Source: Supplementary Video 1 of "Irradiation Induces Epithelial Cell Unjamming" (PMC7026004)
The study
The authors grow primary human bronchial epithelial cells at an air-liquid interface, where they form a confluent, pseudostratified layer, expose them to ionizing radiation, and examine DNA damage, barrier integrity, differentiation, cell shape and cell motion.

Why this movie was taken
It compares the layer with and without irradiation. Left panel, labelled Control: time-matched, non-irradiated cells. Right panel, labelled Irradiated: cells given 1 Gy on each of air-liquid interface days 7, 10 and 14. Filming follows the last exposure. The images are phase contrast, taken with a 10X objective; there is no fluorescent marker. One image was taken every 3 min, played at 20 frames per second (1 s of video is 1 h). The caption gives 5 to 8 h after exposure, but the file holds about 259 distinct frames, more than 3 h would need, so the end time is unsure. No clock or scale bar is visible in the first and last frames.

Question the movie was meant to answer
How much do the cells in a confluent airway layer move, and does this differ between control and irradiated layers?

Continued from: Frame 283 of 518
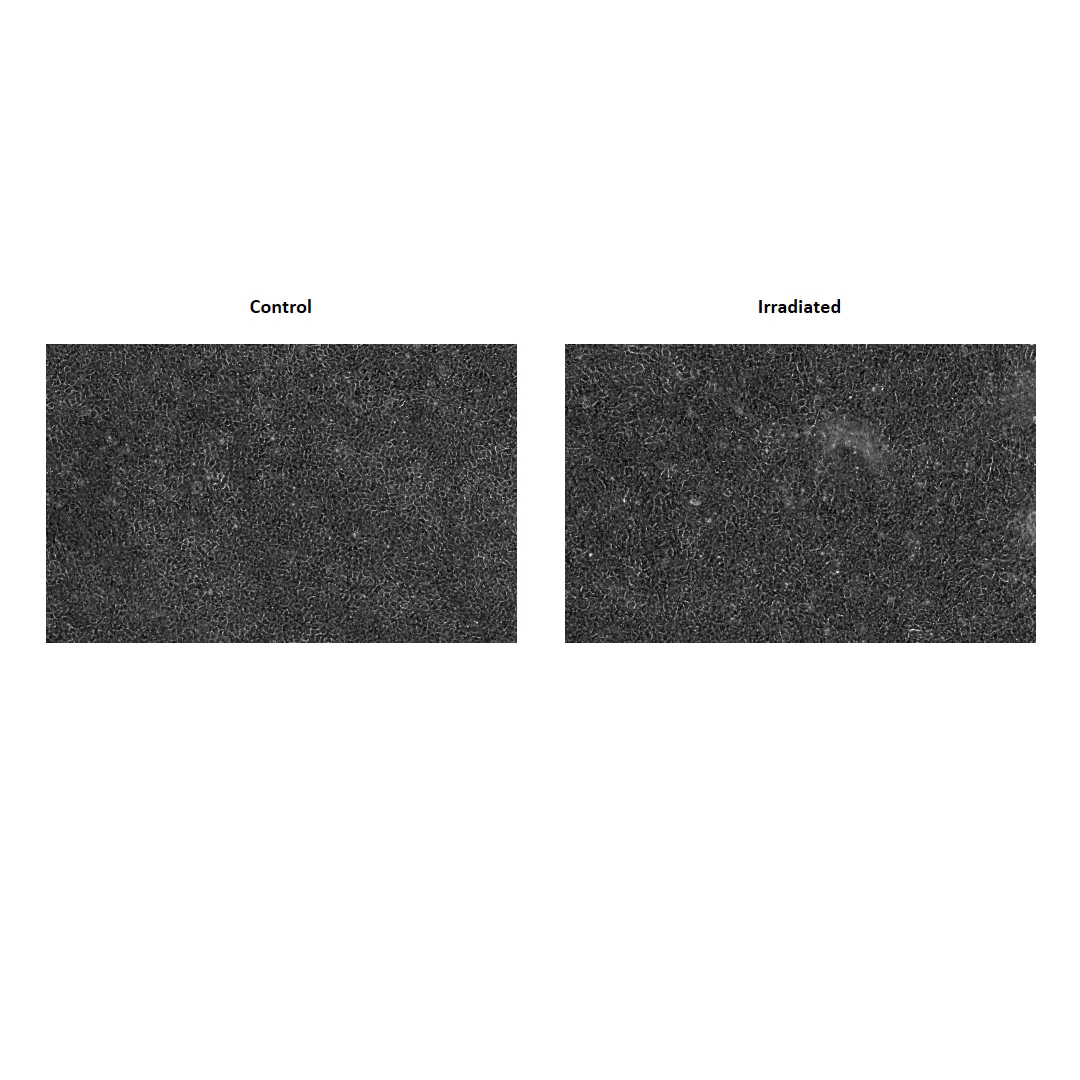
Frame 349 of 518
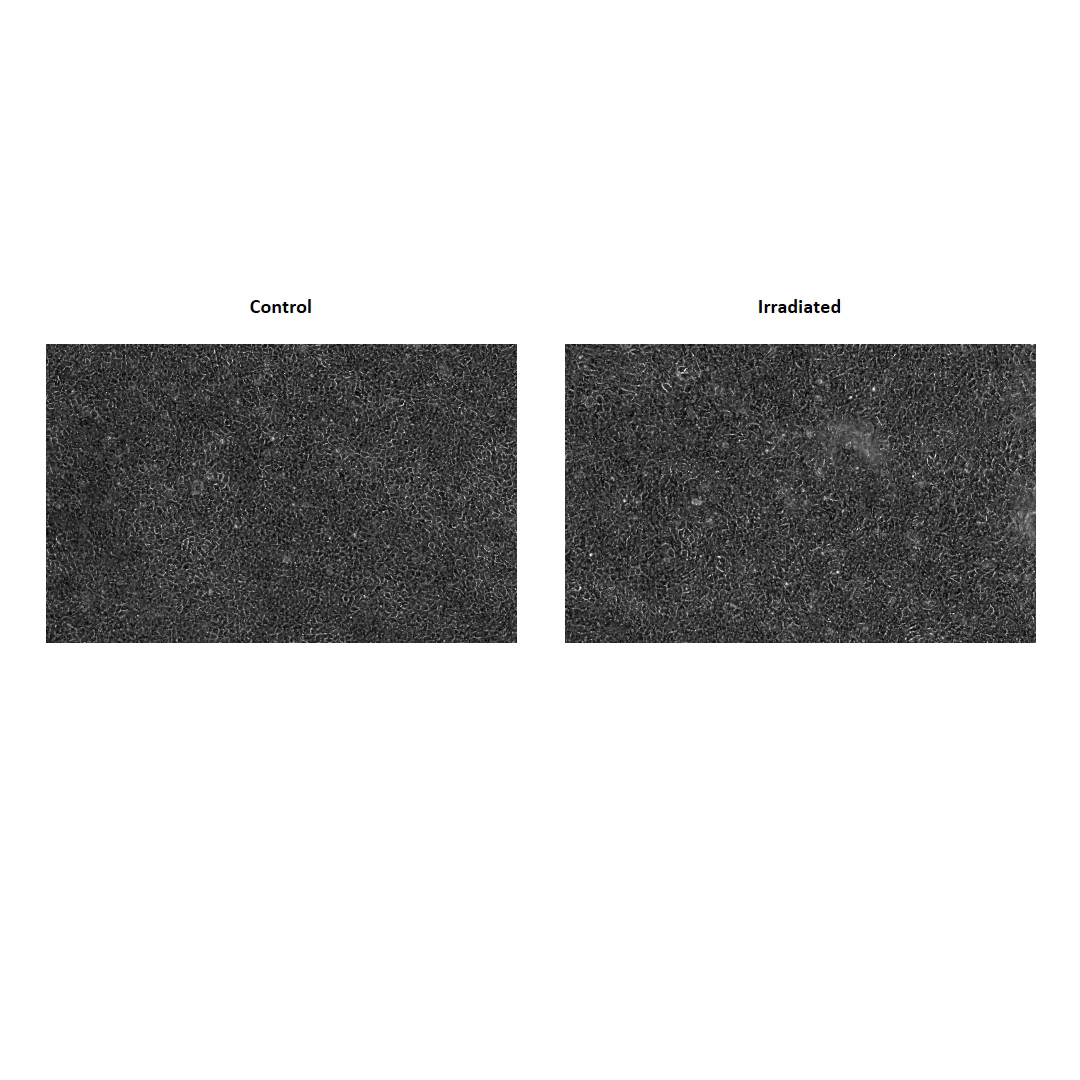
The irradiated layer flows again over about 2.2 h, now mainly as a curved stream passing beneath the arch and bending away from it, whose fastest cells cover about three quarters of a cell width. Fixed specks beside it show that the cells, not the stage, are moving. Motion weakens toward the end of the interval. The control cells mostly move less than a tenth of a width, so the cells around its bright-bordered cluster stay jammed.

One cluster of irradiated cells, away from the arch, gains a bright, ring-like outline and keeps it through the second half. Those cells may be doming where moving groups press together, though a droplet could look similar.

The control ring strengthens, and a new bright body about one cell wide appears elsewhere in the control sheet late in the interval. Cells being extruded would look like this in either layer, so such bodies need not report radiation damage.

The arch dims, especially its inner limb, the edge haze fades, and the neighbouring patch spreads, again fitting mucus redistributing.

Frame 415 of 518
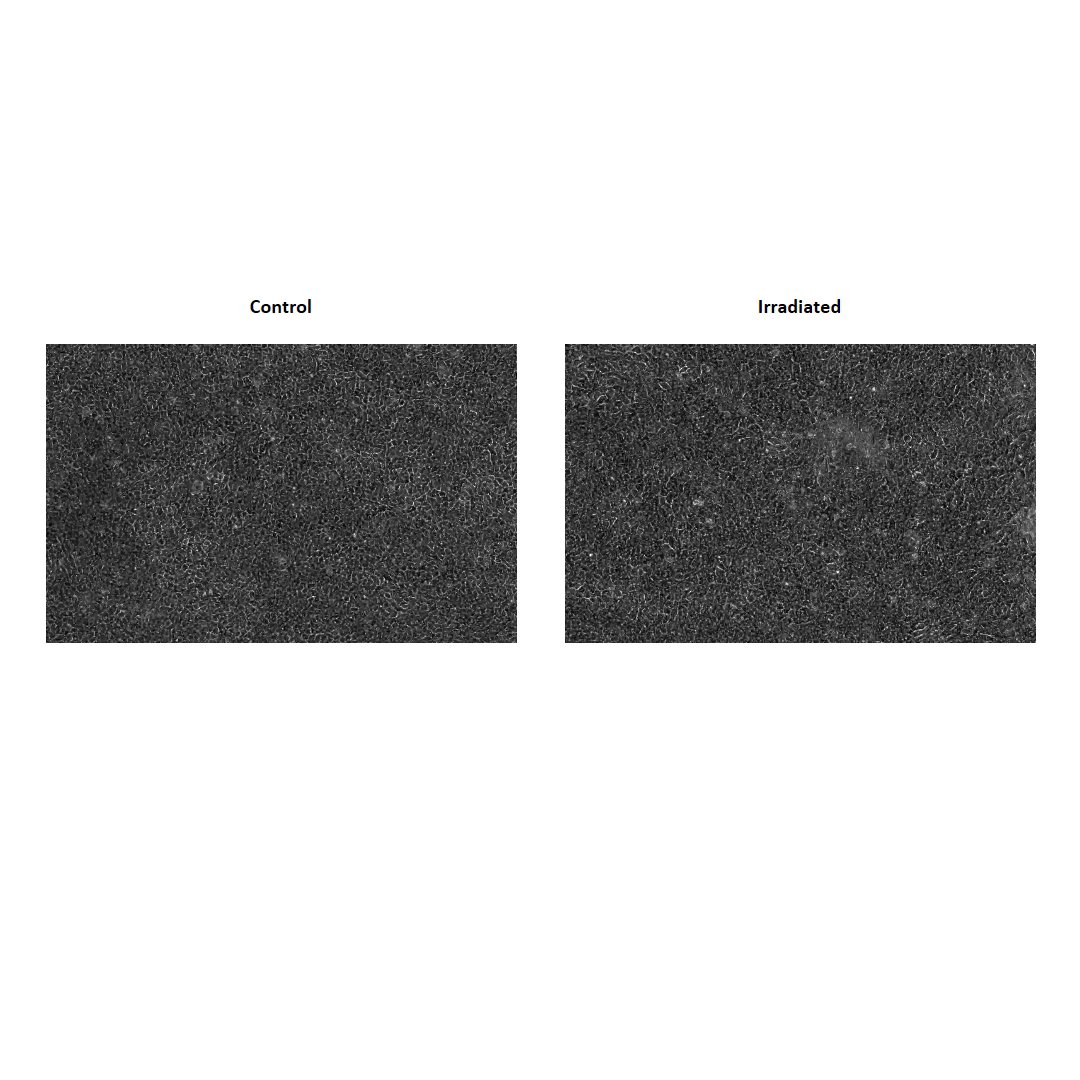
The irradiated layer is slowing. Over about 2.2 h most of its cells advance less than a fifth of a cell width, the broad streams seen earlier are gone for the first part, and a weaker group near the edge patch is the main movement later, with the fastest cells covering about half a width. The sheet may be settling back toward arrest as cells repair or crowd, but culture conditions under the microscope could also slow it.

The control cells stay in place. Their ring-shaped feature, larger bright-bordered cells and isolated bright bodies keep their spacing throughout, and most cells shift less than a tenth of a width, as expected of a jammed layer.

A new group of bold outlines emerges beside the arch, while the ring-like cluster breaks into separate streaks, so any doming there was temporary. The arch dims mainly midway and ends diffuse, and the edge patch shrinks to a sharper-edged remnant, still consistent with mucus thinning in place.

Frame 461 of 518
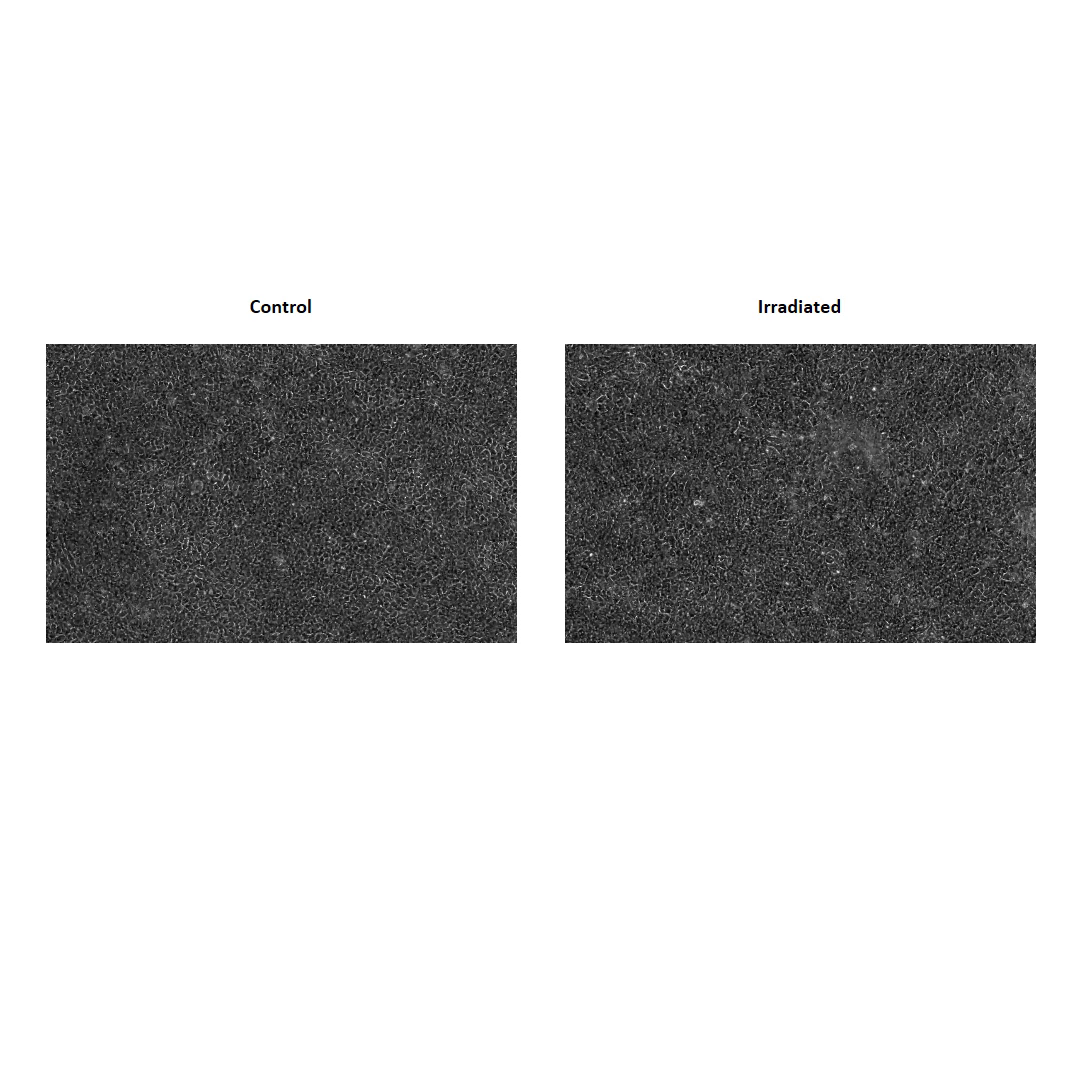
The irradiated layer moves little now. Over about 90 min its fastest cells cover about a third of a cell width and most less than a tenth, so the streams of the first hours have largely died away. It still moves more than the control, whose cells hold their compact mosaic at the level of measurement noise.

The bold outlines beside the arch persist and break into more separate streaks, similar outlines near one corner become more prominent, and streaks along the far border fade. With so little displacement, local shifts in apical height or focus are likelier causes than migration.

The arch settles from a diffuse patch into a dim slanted band much like one seen earlier, and the edge patch fades further, again fitting mucus redistributing in place. The compact bright body persists among the irradiated cells, as the ring does among the controls.

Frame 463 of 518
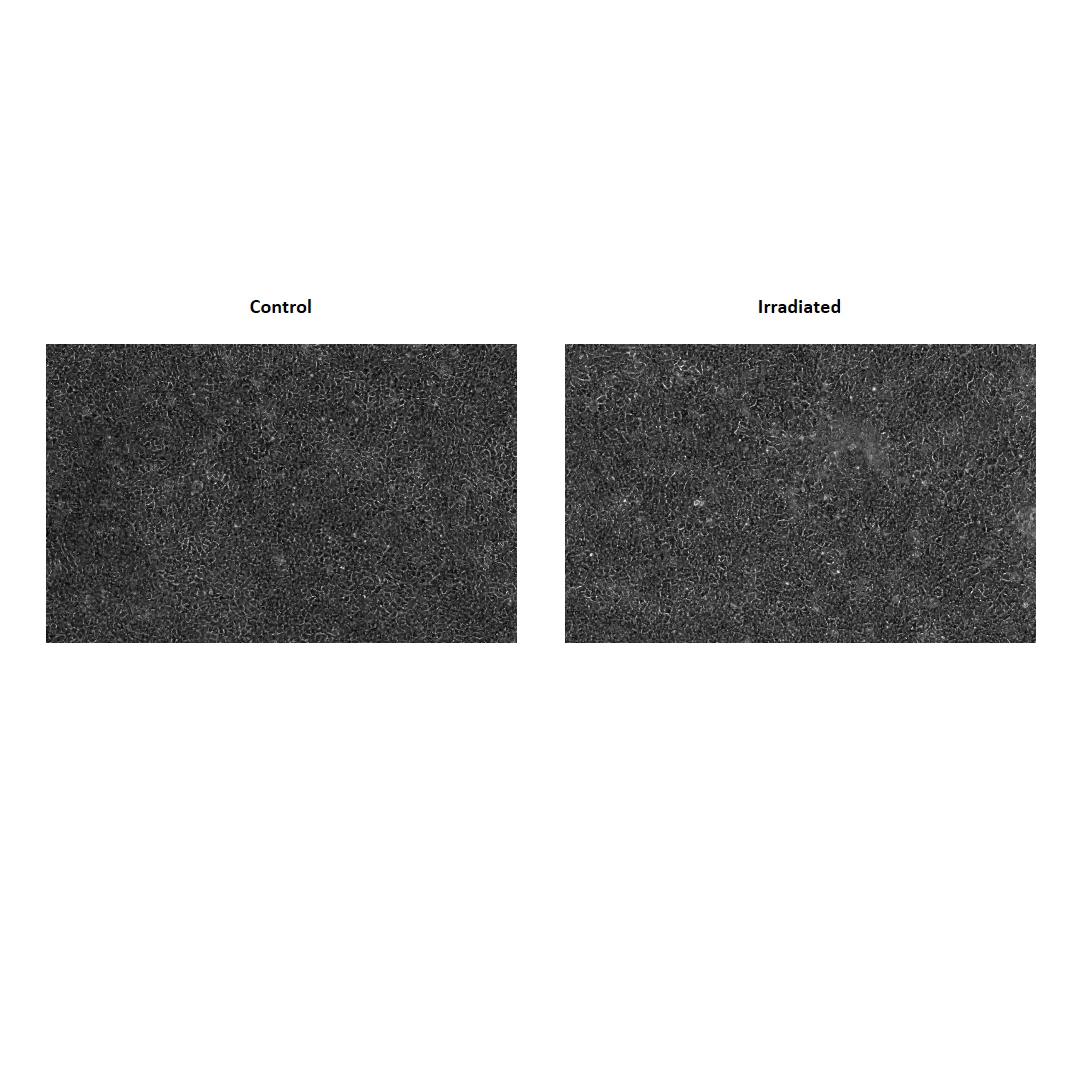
Neither layer visibly rearranges in what is probably one 3 min step. The control cells keep their larger, bright-bordered cluster and isolated bright bodies in place. The irradiated cells keep their specks, dim arch and small edge patch, and the bold outlines beside the arch and in the corner stay at the same sites.

Many of the irradiated cells' streaks nevertheless soften into a finer mesh across much of the sheet, and the haze around the arch looks smoother. Even the early streams would move only about a twentieth of a cell width in this time, far too little to redraw borders this widely, so a slight focus or exposure change is the likelier cause. A streak that appears or fades is therefore weak evidence for cell rearrangement; a border that is displaced steadily past fixed specks, as in the earlier hours, is not open to that objection.

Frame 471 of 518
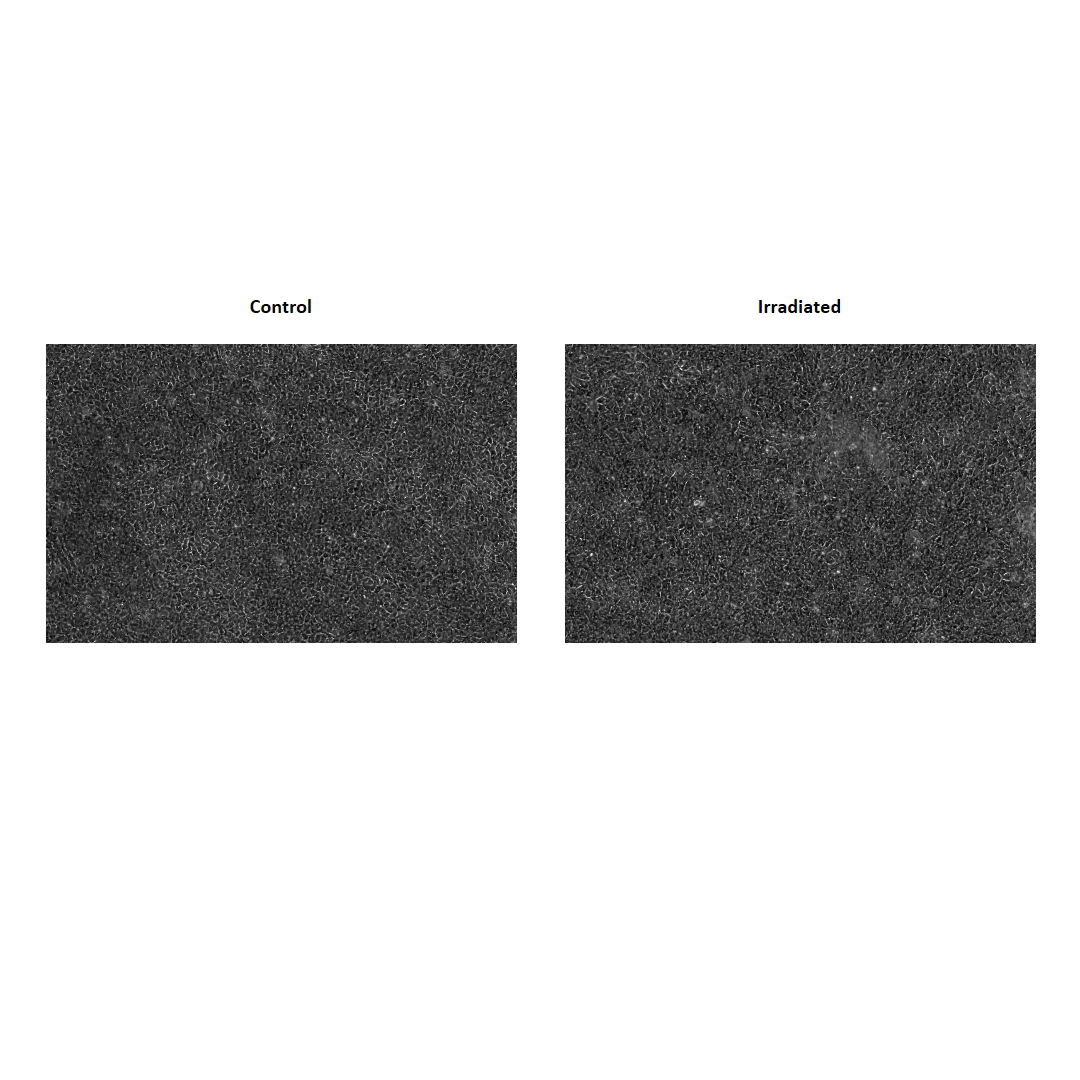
Neither layer visibly rearranges over about 18 min. The control cells keep their larger, bright-bordered cluster and isolated bright bodies in place. The irradiated cells keep their specks and small edge patch in place, and their arch stays where it was while its slanted limb becomes slightly more distinct against the cells beneath. Slight mucus redistribution or a small focus shift would explain that equally well.

The bold outlines beside the arch and in the corner fade a little without moving, as do streaks in much of the sheet, so a shared optical cause is likely. The irradiated cells advance less than a tenth of a cell width, even in their fastest group. Groups in the first hours covered up to a fifth of a width in a shorter time, so this quiet supports a real slowing of the irradiated layer.

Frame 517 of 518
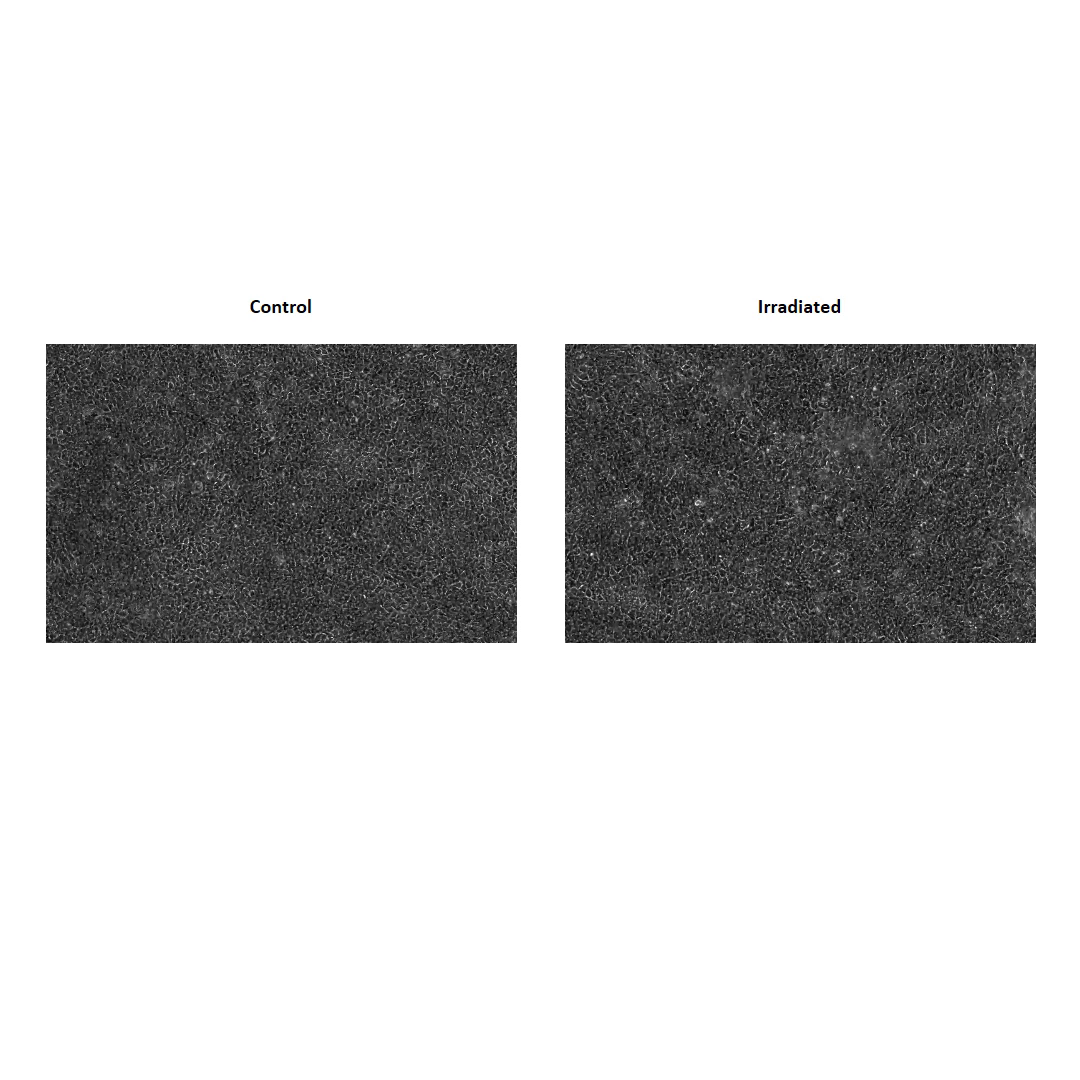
The irradiated layer ends nearly still. Over about 90 min most of its cells move less than a tenth of a cell width and the fastest about a third, while the control cells stay packed with no shift beyond measurement noise. The control's larger, bright-bordered cells still keep their spacing, as a jammed layer would.

The arch regains both limbs about a third of the way through, then dims to a diffuse patch, and a separate soft patch gradually emerges among irradiated cells where the sheet had looked uniform. The edge patch and fixed specks hold their places, so mucus thinning in one spot and gathering in another fits best, although the new patch could also be cells thickening locally.

The bold outlines beside the arch and in the corner fade and new streaks appear elsewhere, so those outlines marked no lasting change in cell shape.

Across the whole movie, the irradiated cells flowed in shifting groups for about 11 h and then slowed, whereas the control never flowed. That is what partial unjamming after irradiation would look like, in one field per condition.

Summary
Both panels show a sealed airway layer in which junctions couple each cell to its neighbours. With no free edge to migrate into, any movement requires cells to deform, exchange neighbours or flow together. Counting duplicated frames once, the movie holds about 345 images, or about 17 h at 3 min each, longer than the caption's 5 to 8 h window, so times are from movie start.

The control cells stayed a compact cobblestone. They moved only a few hundredths of a cell width per hour, near measurement noise, and most ended within about half a width of where they began, as a jammed layer would.

The irradiated layer stayed confluent but flowed. Groups about ten cells across moved together past fixed specks, heading in different directions and sometimes turning back. The fastest reached about one cell width per hour in the first 2 h. The streams weakened after about 11 h, and the layer was almost still at the end. The haze of its arch and edge changed in place, probably as mucus redistributed. No wound or gap appeared.

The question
For these two fields, the movie answers the question: irradiated cells moved more. Typical irradiated speed in the first 11 h was roughly 0.1 to 0.2 cell width per hour, several times the control's, and the fastest groups were far faster (frames 5 to 71, 77 to 139, 155 to 221 and 283 to 349). The motion was collective: velocities matched over several cell widths, then lost their correlation. Other work describes unjammed bronchial layers as migrating in cooperative packs with barrier intact, and jammed ones as essentially stationary (PMC7542457), so partial unjamming fits. Focus changes alter border sharpness in both panels, but cannot carry irradiated borders steadily past fixed specks. One field per condition gives no variation between cultures, and without a scale bar speeds are only in cell widths.

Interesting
The irradiated streams do not persist: over the first 8 h, motion at one place is unrelated to its direction 2 h later and tends to be opposite after 3 to 4 h. The sheet may partly spring back, as a material near the jamming point could. Confidence is moderate; laser cuts of junctions during a stream would show whether tension builds and reverses.

The irradiated flow fades after about 11 h while the control is unchanged. Repair, crowding or conditions on the microscope could cause this. I am fairly confident of the slowing, less of its cause; filming fresh irradiated layers from later start times would separate them.

A rounded body appears among irradiated cells by about 4.5 h, condenses by 6.5 h and stays. The control also gains a ring by about 9 h and a bright body near 11.3 h. These may be extruded cells held at the surface, in which case such events are not specific to radiation. Confidence is low; live caspase and membrane markers in many fields would test it.

